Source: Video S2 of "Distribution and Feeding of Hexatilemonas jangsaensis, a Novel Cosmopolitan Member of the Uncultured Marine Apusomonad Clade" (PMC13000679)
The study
The authors isolated a small heterotrophic flagellate, Hexatilemonas jangsaensis strain MHF056, from the surface water/sediment interface of a Korean beach. They describe its shape by light and electron microscopy, its 18S rRNA phylogeny, its feeding and its occurrence in ocean sequence data. Extended cells average about 5.6 by 2.9 µm and have two flagella, the anterior one part of a proboscis.

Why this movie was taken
To examine how the living cell deals with bacteria. 25 µl of culture was placed inside a 0.5 mm thick silicone ring on a slide, sealed with a coverslip and filmed in phase contrast. There is a single panel, with no stain or fluorescent label. The red colour marks a rod-shaped bacterium that the authors follow as prey. Both the first and last frames are labelled "X2 speed"; no clock is visible in them, and the frame interval is not given. Scale bar 5 µm.

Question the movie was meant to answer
How does the cell behave towards nearby bacteria, which parts of it move, and what happens to the red-marked bacterium?

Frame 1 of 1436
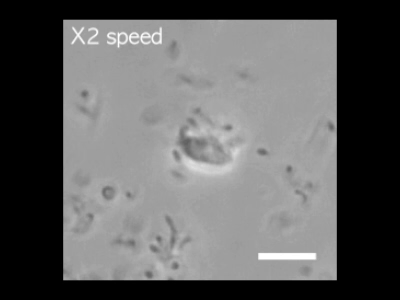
The cell is a bacterivorous apusomonad, a small predator from a lineage close to the one that gave rise to animals and fungi. In other apusomonads, a firm pellicle supports the dorsal surface, while the softer ventral side can put out pseudopodia. The anterior flagellum runs inside a membranous sleeve to form the mobile proboscis, and the posterior flagellum lies beneath the body and is associated with gliding. Prey is typically engulfed by phagocytosis on the ventral side, so capture requires bringing a bacterium to a deformable membrane. This movie tests how the proboscis, the body and any pseudopodia share that work.

At the start, the cell sits among many potential prey, with several bacteria within about a micrometre of its surface. The body is compact, roughly 4.5 µm long, and tapers at one end. At the other, a short dark hook bends toward the side where bacteria are clustered; this is probably the proboscis. The smooth convex margin is probably the stiff dorsal face, and the less regular opposite margin the ventral one, though the halo of phase contrast hides fine processes there. No bacterium is marked yet, neither flagellum can be traced with confidence, and a single frame cannot show whether the cell is gliding, searching or already feeding.

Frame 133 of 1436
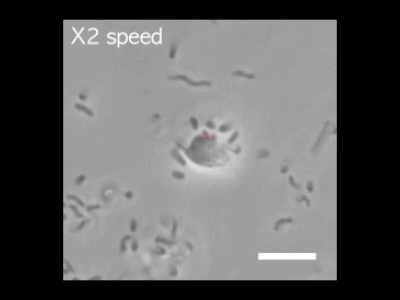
The cell is handling prey from a fixed spot rather than gliding after it: the body stays put while the proboscis sweeps. That organ curls over the ventral side and straightens at least three times, then swings outward, away from the bacteria, which strengthens its earlier identification. Such bending is probably powered by the enclosed anterior flagellum, but no bacterium is clearly carried by a stroke here. As the proboscis swings out, the body shortens from about 5 to 4 µm and rounds up, mainly by withdrawing its anterior end.

On the ventral side, a dark lobe comes into view near the proboscis base as the focus sharpens, then persists, while the opposite margin stays smooth, fitting a soft feeding face and a stiffer dorsal one. Late on, the lobe narrows to a point, and the marked bacterium lies at that tip. The lobe may be a pseudopodium, or partly the bacterium itself pressed on the membrane; contact is not yet ingestion. A second bacterium, probably seen end-on as a small round dot, sits just behind it against the same face. Neighbouring bacteria pivot but keep their arc around this face, perhaps stuck to the glass or held by unseen processes.

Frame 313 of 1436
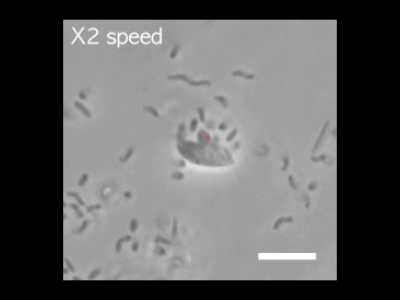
The cell first draws in further and then lengthens abruptly, bringing its proboscis back over the feeding side while the marked bacterium stays attached. The body shortens from about 4 to 3.3 µm, then extends to about 4.6 µm within roughly 20 frames and to nearly 5 µm soon after, mostly at the anterior end. Because the proboscis swings inward in the same step, the two may be coupled, though a roll of the body could add apparent length. The proboscis then stays beside the arc of bacteria, perhaps fencing in prey, but it does not visibly push the marked one.

More slowly, the ventral lobe comes to lie alongside the bacterium, which now sits against its flank in a more upright position. Seeing both side by side favours a pseudopodium over the bacterium itself, though a second bacterium is not excluded. Actin-driven membrane is probably gripping the prey, as in early phagocytosis, but the bacterium remains outside the main body and no closed vacuole is visible.

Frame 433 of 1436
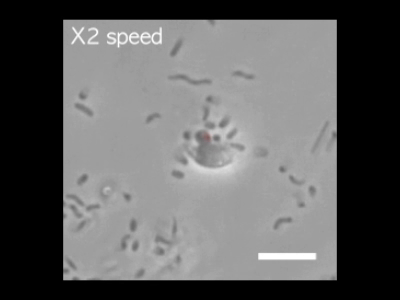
The cell draws itself in around the prey site while its proboscis swings away from the feeding face. The proboscis first straightens into a slender rod, then drops outward and fades, probably leaving the focal plane. In the second half of the interval, the body shortens from about 5 to 4 µm, mainly by withdrawal of its anterior end. Extension therefore looks reversible, and again changes along with proboscis posture, although a roll could still mimic shortening.

The marked bacterium hardly moves through all this. The lobe beside it becomes a rounder, darker knob, with dense cytoplasm gathered beneath it, consistent with an actin-based pseudopodium holding prey while the body reshapes. The bacterium still lies outside the main body, so uptake is not shown.

As the proboscis withdraws, a neighbouring bacterium shifts into the vacated space and ends up close to the knob. This fits the fencing idea, but the proboscis may instead have drawn it there by flow or brief contact.

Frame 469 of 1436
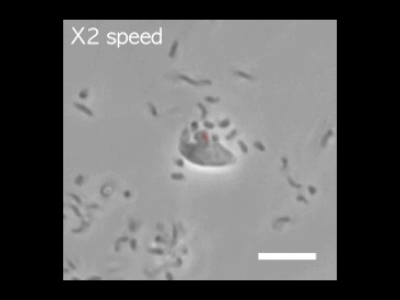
The cell re-extends and swings its proboscis back over the feeding side, repeating the earlier extension but with the order now visible. The anterior end spreads first: a thin curved rim appears beyond the dense cytoplasm, separated by a clear crescent, which then fills as the body reaches about 5 µm. The rim may be the edge of the stiff dorsal pellicle with softer cytoplasm flowing in behind it, though a roll exposing the ventral hollow could look similar. Only then does the proboscis come into view pointing outward, rise and curl inward, so body extension does not depend on its inward stroke.

During that curl, the unmarked bacterium beside the knob shifts ahead of the proboscis into the arc of prey. This is the best evidence so far that the proboscis herds bacteria, by touch or by flow. The marked bacterium keeps its place beside the knob, which still looks distinct from the body, so it is held or stuck there but not yet taken in.

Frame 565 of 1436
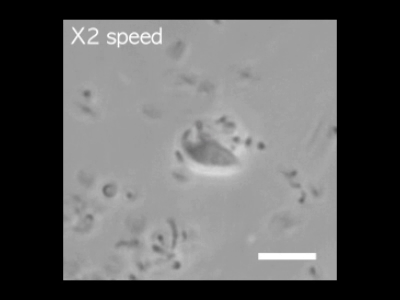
The cell keeps working at the same spot, but its feeding face drops out of focus, so nothing in this interval establishes uptake. The knob and the bacterium beside it lose their separate outlines and merge into one dark lump. This then seems to flatten into a low mound continuous with the body, and by the end a broad shoulder of dense cytoplasm occupies the site. A pseudopodium closing over prey and retracting, probably by actin-driven phagocytosis, could look like this. However, bacteria many micrometres away, which the cell cannot affect, blur over the same frames, so a shift of focal plane is the simpler explanation. The authors' mark also disappears as focus goes, which says nothing about ingestion. No food vacuole can be distinguished.

The proboscis drops from view, then reappears hooked over the feeding side, fades and returns, so its sweeping probably continues although the blur hides part of it. The surrounding arc loosens and several bacteria change position or fade, which argues against all of them being firmly stuck to the glass.

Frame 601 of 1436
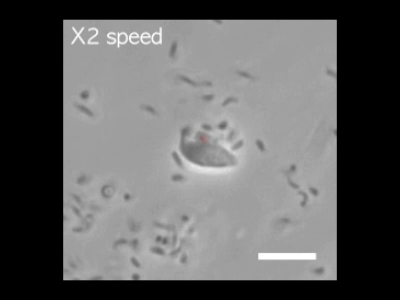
The cell is still holding the marked prey at its ventral surface. As detail returns, the bacterium is marked again inside a raised lump with a darker border, projecting from the feeding face. That border may be a pseudopodium partly wrapped around it, like an actin-built phagocytic cup, but the border could also be the bacterium's own edge. The lump barely changes afterwards, so any engulfment is slow or stalled compared with the proboscis stroke.

The proboscis unhooks, holds a straight outward posture for about half of the interval, then quickly rises beside the feeding side. Its dark tip ends where an unmarked bacterium had been lying, so it touches or overlaps that cell without visibly carrying it. The prey stays put throughout, which suggests the ventral surface does the gripping, while the proboscis works independently around it. Several neighbours remain arrayed close to this face.

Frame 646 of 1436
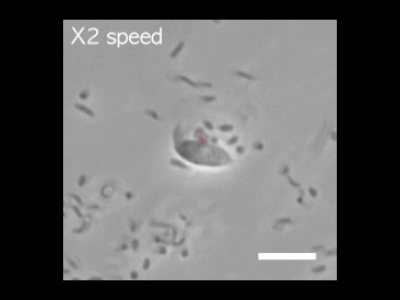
The cell keeps its grip on the marked prey while the proboscis sweeps twice. It swings outward, rises briefly to upright, swings out again for about a quarter of the interval, then rises quickly toward the feeding side, where its blurred tip probably bends out of focus. No bacterium is carried by either stroke. As it rises the second time, the anterior end of the body advances by about half a micrometre and the rear follows slightly less, so the cell probably slides or rolls a little against prey that hardly moves.

By the end, the marked part sits against the ventral surface with a dark arch over its outer side. This fits a pseudopodium curling over the bacterium in an incomplete phagocytic cup, but the arch could be the bacterium's unmarked end. A pale spot in the nearby cytoplasm is too faint to call a food vacuole.

During the last stroke, a rod beside the dorsal margin pivots and a shorter neighbour disappears, perhaps moved by flow or contact. Neither is captured there, which fits a stiff, non-feeding dorsal face.

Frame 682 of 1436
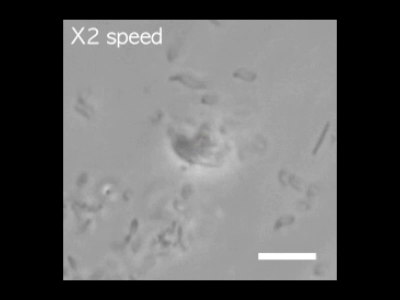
The cell keeps the marked prey gripped against its ventral surface, and the structure over it becomes more like a pseudopodium. Early in the interval the dark arch lengthens into a hook that rises from the feeding face, passes around the marked part and meets an unmarked neighbour, then stays in that form. A membrane fold advancing over the prey, probably actin-driven, would look like this, but the neighbour may simply have moved against the arch.

At the same time the dense cytoplasm appears concentrated in the anterior half and beneath the prey, leaving the posterior half pale and grainy. Cytoplasm flowing toward the capture site is possible, though a focus change that starts then could instead expose a thinner or hollow ventral region.

The proboscis swings outward early on, then is seen only as a short or blurred stub, with no bacterium carried. At the end a larger focus shift leaves a dark projection at the prey site, so the faded mark is not evidence of ingestion.

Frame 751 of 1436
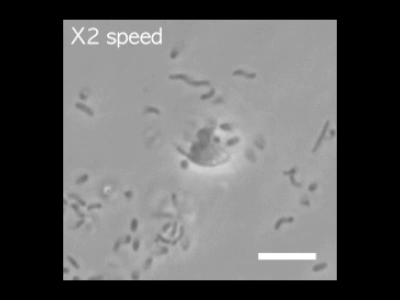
The cell now carries a broad, rounded lobe on its ventral surface, about 1.5 µm across and wider than the neighbouring bacteria. Once focus recovers, the lobe stands beside a smaller bump near the proboscis base, with a notch between them. The notch then narrows until both join the dense anterior cytoplasm, while the body shortens by nearly a micrometre, to about 3.6 µm. A pseudopodium filling out around prey, probably by actin assembly, would look like this. The hook of the last note may have swollen into this lobe, or the two may be different focal sections of one structure; the blurred frames between them hide the change. No mark is visible, so the lobe may contain the prey, but ingestion is not shown. The pale posterior half persists in focus, favouring cytoplasm concentrated toward the capture site, though a roll is possible.

The proboscis tilts partway toward the feeding side and drops back without visibly carrying prey. Bacteria stay close to the lobe; one, probably seen end-on before, now lies lengthwise, while another reaches the dorsal margin near the proboscis base without being engulfed.

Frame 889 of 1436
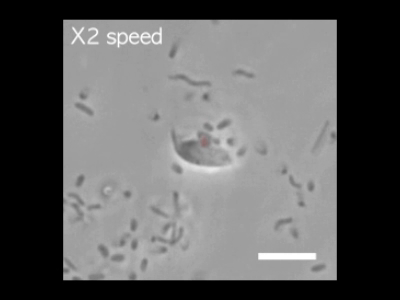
The cell draws its broad ventral lobe back and lengthens again, with the marked prey still held outside. Early on, the body extends from about 3.5 to 5 µm and flattens, while the lobe shrinks to a small dark arch over the prey and a gap opens between it and the neighbouring bacterium it had met. The pale posterior half darkens in the same step, so cytoplasm probably flows back from the lobe and anterior end, although a roll could also redistribute the contrast.

The prey hardly shifts, and its marked part sits at the body's ventral edge beneath the arch. The lobe was therefore not a completed engulfment: the pseudopodium may grip, swell and partly retract without closing. No food vacuole is visible.

The proboscis points outward, blurs out of view during extension, then alternates between upright and outward postures and ends upright beside the anterior end. A rod that drifts in front of that end is gone afterwards, with no sign of capture, so proximity alone does not trigger uptake.

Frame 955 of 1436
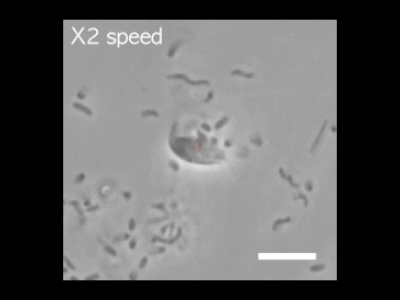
The cell now appears to be taking the marked prey inward, the strongest evidence yet for ingestion. For most of the interval the marked part stays at the ventral edge; then, over about the last 20 frames, it moves roughly 0.5 µm inward and forward and comes to lie within the body outline. The whole field also shifts by about 0.2 µm at the very end, but that is already subtracted. Membrane closing around the prey, probably actin-driven, would carry it inward this way, but a bacterium passing over or under the cell could look similar. No vacuole boundary is clear.

The dark arch does not follow: it sharpens into a wedge outside, beside the neighbouring bacterium, and a dark band about 1.5 µm long still joins it to the mark. The band may be prey plus pseudopodium, or one rod lying half inside, with the mark now drawn on its inner part. The posterior half pales again, perhaps as cytoplasm shifts forward or focus changes.

The proboscis curls over the feeding side three times, with outward or upright postures between, and ends upright. It never visibly pushes the prey in, so the ventral surface probably does the uptake.

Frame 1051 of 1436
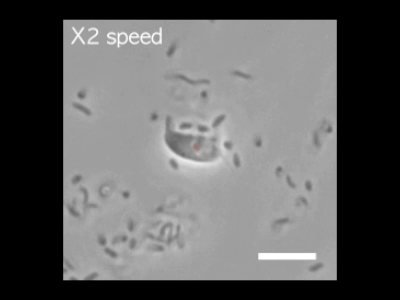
The cell has probably taken the marked bacterium in, at least for most of its length. The mark stays inside the body outline throughout, about 1 µm beneath the ventral margin by the end, which makes a bacterium merely passing over or under the cell less likely. Where it lies, a dark rod a little over 1 µm long becomes visible inside the body, standing roughly at right angles to the feeding face with the mark at its inner end. A pale crescent curves around that end. A young food vacuole or a deep phagocytic pocket would look like this, but the rim stays open toward the ventral face.

The ventral wedge shrinks to a low bump, then the feeding face becomes nearly straight. This fits an actin-based pseudopodium withdrawing after closure, or the rod's outer end sliding in. The small knob just behind is probably the end-on bacterium that has sat there from the start and still hardly moves. An unmarked rod comes into focus beside another, so two now lie just outside this face.

The proboscis tips outward several times and curls over the feeding side twice without carrying prey, so retention does not depend on its stroke. A fine thread extends from the posterior end, probably the trailing flagellum. By the end the body has advanced about half a micrometre, and the mark partly follows.

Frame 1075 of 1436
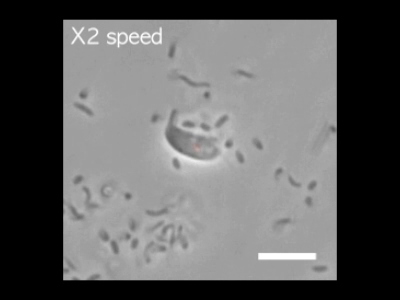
The cell keeps the marked bacterium inside its body, and the ventral surface it probably entered through now looks closed. The low bump over the prey flattens, leaving a nearly continuous margin while nearby bacteria stay well defined, so focus loss alone explains this less easily than before. The end-on bacterium still shows faintly against the posterior part of that face. The mark keeps its place in the body but becomes fainter and patchy, with pale material around it. The prey may be settling into a fluid-filled food vacuole or turning out of focus; a fading annotation does not show digestion. A rounder pale area just behind it, partly edged by darker cytoplasm, could belong to that vacuole or be a separate one.

The proboscis briefly tips outward, where its tip meets or overlaps a free bacterium, then returns and leans slightly over the feeding side. That bacterium is not carried in, and the two beside the ventral face remain outside. The posterior thread persists, supporting the trailing flagellum.

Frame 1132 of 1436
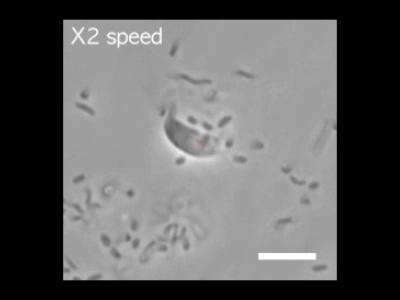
The cell reworks its posterior ventral surface, so the closed appearance of the margin does not last. Near the end, the margin behind the middle of the body breaks into dark knobs with pale gaps, while the dorsal edge stays smooth. Renewed actin-based protrusion, or membrane still sealing around the prey, could produce this, though a roll could also expose an uneven ventral hollow. The small knob that stands clear toward the posterior end is probably the end-on bacterium again, not part of this activity.

The mark vanishes for a few frames and returns about 0.5 µm nearer the feeding face, then holds its place until the margin recedes and leaves it just beneath a dark knob. The dark core and pale rim visible in the body without the mark shift less than this, so the jump is at least partly the annotation being placed again. The mark is stronger and elongated, so the earlier fading was not digestion. Ingestion remains likely but less secure: the prey may lie in a shallow vacuole or a still-open ventral pocket.

The proboscis curls over the feeding side, flicks outward, then passes through blurred postures to upright. The nearest ventral bacterium pivots around the curl, probably from contact or flow, but is not captured. The posterior thread remains visible.

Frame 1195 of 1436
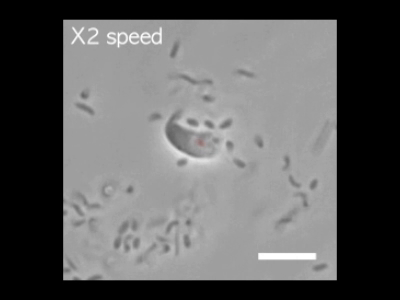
The cell restores its ventral margin over the marked bacterium, making an internal position more secure again. For most of the interval a dark arm beside the prey comes and goes within pale surroundings; only toward the end does darker cytoplasm join into a band between the mark and the feeding face. Membrane sealing or a retracting pseudopodium, probably actin-driven, would produce this, though a slight roll could also bring the margin back into view. The small knob left near the posterior end is probably the end-on bacterium, still in place.

The prey hardly moves within the body. Its mark flickers and ends more compact. At times the dark core beneath it is almost ringed by paler cytoplasm, which could be a food vacuole, but the boundary is incomplete and digestion is not shown.

The proboscis curls over the feeding side three times, standing straighter in between. The nearest ventral bacterium often turns steeper near a curl and lies flatter between them, which fits contact or flow from the stroke, yet it is not captured. The posterior thread ends near another bacterium that also pivots, but a pull is not evident. The body stays in place.

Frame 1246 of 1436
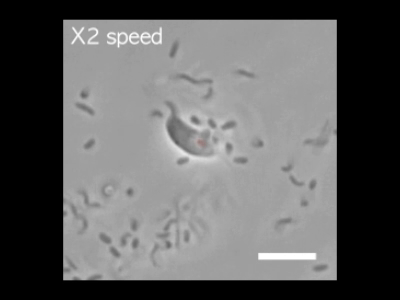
A rounded lobe comes to project from the cell's ventral face directly over the marked prey, so the smooth margin in the last note was not a lasting seal. The dark band there first bunches into a blunt mound. It gradually stands out, ending as a paler lobe under 1 µm across that reaches toward the nearby ventral bacteria. Renewed actin-driven protrusion is one explanation. However, lobe and mark line up as one dark rod crossing the margin, about 1.8 µm long and only somewhat longer than its free neighbours, so the lobe may be the outer part of the prey, still not fully inside. The body also looks slimmer by the end, so a roll could be exposing it. The end-on bacterium behind it persists, and the posterior margin around it recedes late.

The mark stays put within the body outline at the inner end of this rod, consistent with retention in a vacuole or ventral pocket. No complete vacuole boundary or digestion is visible.

The proboscis alternates between upright and curled postures, then extends outward with its tip bent away from the feeding side. The nearest ventral bacterium now turns steep once with the proboscis upright and once with it curled, weakening the last note's link to the curl. No neighbour is captured.

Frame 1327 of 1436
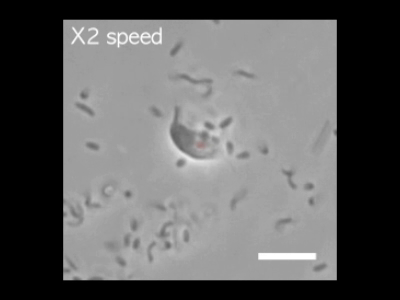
The cell keeps reshaping the ventral lobe over its prey, while the proboscis curls over the nearest unmarked bacterium without visibly capturing it. As the proboscis swings in from its outward posture, that bacterium turns to a smaller, end-on outline. It then blurs where it lies, and a faint smudge remains at the same spot as the proboscis slowly reopens to upright. It has probably left the focal plane, perhaps tipped by contact or flow from the stroke; no movement toward the ventral surface and no entry into the cell are seen.

The pale ventral lobe darkens over the same frames, lengthens briefly, then becomes a compact dark knob. An actin-based pseudopodium may have condensed, or the outer part of the prey may have turned. The knob and the mark now look like two separate dark bodies with paler material between and around them.

The marked prey shifts only about 0.2 µm deeper, and its mark broadens within paler posterior cytoplasm. Dense cytoplasm remains anterior as the body shortens slightly. A vacuole or open ventral pocket still fits; digestion is not shown.

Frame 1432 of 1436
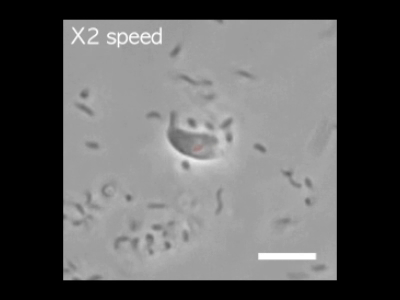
The cell draws its ventral lobe back and closes its margin over the marked bacterium again, so that by the end of the interval the prey is most likely internalised. The dark knob over the prey sinks early into the ventral face. The mark then lies about 0.3 µm deeper, roughly 1.4 µm beneath the feeding face and 1 µm from the dorsal edge. It now covers an oblique dark rod that is separate from the margin and partly edged by pale material. A pseudopodium retracting as a food vacuole settles inward would look like this, though a late focus shift may exaggerate the smooth margin. No complete vacuole boundary or digestion is visible.

The end-on bacterium at the posterior ventral corner looks larger and finishes flush with the margin, as darker cytoplasm extends backward along this face and the body lengthens slightly. The cell may be starting to envelop it, or merely overlapping it.

A bacterium returns to focus beside the proboscis where one had blurred, so it was probably not captured. The proboscis repeatedly bends outward and curls over it; the bacterium often stands steep during a curl and lies flatter afterwards, but stays free. Overall, the proboscis probably disturbs nearby bacteria, while the flexible ventral surface appears to do the slow, hesitant uptake.

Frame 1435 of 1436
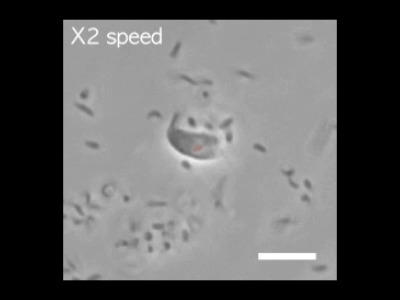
The cell holds its state through these last few frames: the marked bacterium keeps its place inside the body outline and the ventral margin stays continuous, but so short a span cannot show whether a vacuole has sealed or digestion has begun. Only the proboscis clearly moves, leaning from upright slightly toward the feeding side and looking more slender, probably because the enclosed anterior flagellum keeps beating while the body stays still. The unmarked bacteria along the ventral face hardly respond to this small lean.

Free bacteria change more than the cell does. A long wavy one several micrometres beyond the dorsal side tips mostly out of focus, and others well away from the cell turn end-on or pivot. Because they do so beyond the reach of the proboscis, probably through Brownian motion or their own swimming, some of the pivots and disappearances that earlier notes linked to its strokes may have been unrelated to them.

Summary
This apusomonad feeds through its ventral surface. A flexible face, probably driven by actin, puts out lobes against prey, while the dorsal margin stays smooth and the proboscis sweeps independently. Times are frame numbers, because the frame interval is not given.

The cell stayed almost in place throughout. By frame 133 the marked bacterium touched its ventral face beside a dark lobe, with a second, probably end-on bacterium just behind. Through frames 133–469 the prey stayed there while the body shortened and lengthened between about 3.3 and 5 µm. Focus loss hid the site around 565, and the prey was outside at 601. A broad lobe had swollen over the prey site by 751 and retracted by 889, with the prey still at the ventral edge. Between about 937 and 955 the mark moved about 0.5 µm inward. By 1051 a dark rod with a pale crescent around its inner end was visible in the body. At 1084 the mark was placed about 0.5 µm nearer the ventral face again. The margin broke up around 1132, recovered by 1195 and bulged at 1246. By 1432 the mark lay about 1.4 µm deep beneath a continuous margin. Prolonged, hesitant phagocytosis is the likeliest explanation.

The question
The movie answers this partly. The cell holds position among bacteria rather than chasing them. The proboscis moves most, curling and straightening throughout; the ventral surface forms and retracts lobes (133, 751, 889, 1246), and the body changes length (133–469, 751–889). The proboscis may turn or tip neighbours, but it never clearly carries prey, and distant bacteria pivot too.

The marked bacterium is held at the ventral face, enters the body outline by 955, lies shallower after 1084 and is deepest at 1432–1435, so it was probably ingested. Closure is not resolved: focus shifts, no complete vacuole boundary is visible, a single focal plane cannot exclude an open ventral pocket, and the mark is an annotation that may have been placed again between steps. Digestion is not shown.

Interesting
First, uptake looks reversible. The lobe swells and retracts before entry (751–889), and the margin breaks up afterwards (1132, 1246). The cell may be making repeated attempts to close around a rod large for its size; some lobes may instead be the rod's own outer end. Confidence is moderate, as rolling or focus could contribute. Body shortening is not specific to feeding: in the companion gliding movie a cell with no bacterium visibly held at its ventral face shortens from about 5.1 to 4.1 µm and also shows a notched margin. Membrane dye with fast three-dimensional imaging, with and without an actin inhibitor, would test this.

Second, the probably end-on bacterium behind the prey keeps its place within about half a micrometre for almost the whole movie, and only at the end looks flush with the margin. Only the marked one appears to be taken in. The cell may select prey, handle one item at a time, or hold others on unseen processes. Confidence is low; some may simply adhere to the glass. Tracking many cells with labelled bacterial mixtures, plus electron microscopy of the ventral face, would help.

Third, dense cytoplasm often gathers anteriorly while the posterior pales (682, 751, 1132), perhaps supplying the pseudopodium. Confidence is low to moderate, because thickness affects phase contrast. Quantitative phase imaging with a cytoplasmic dye would separate flow from rolling.

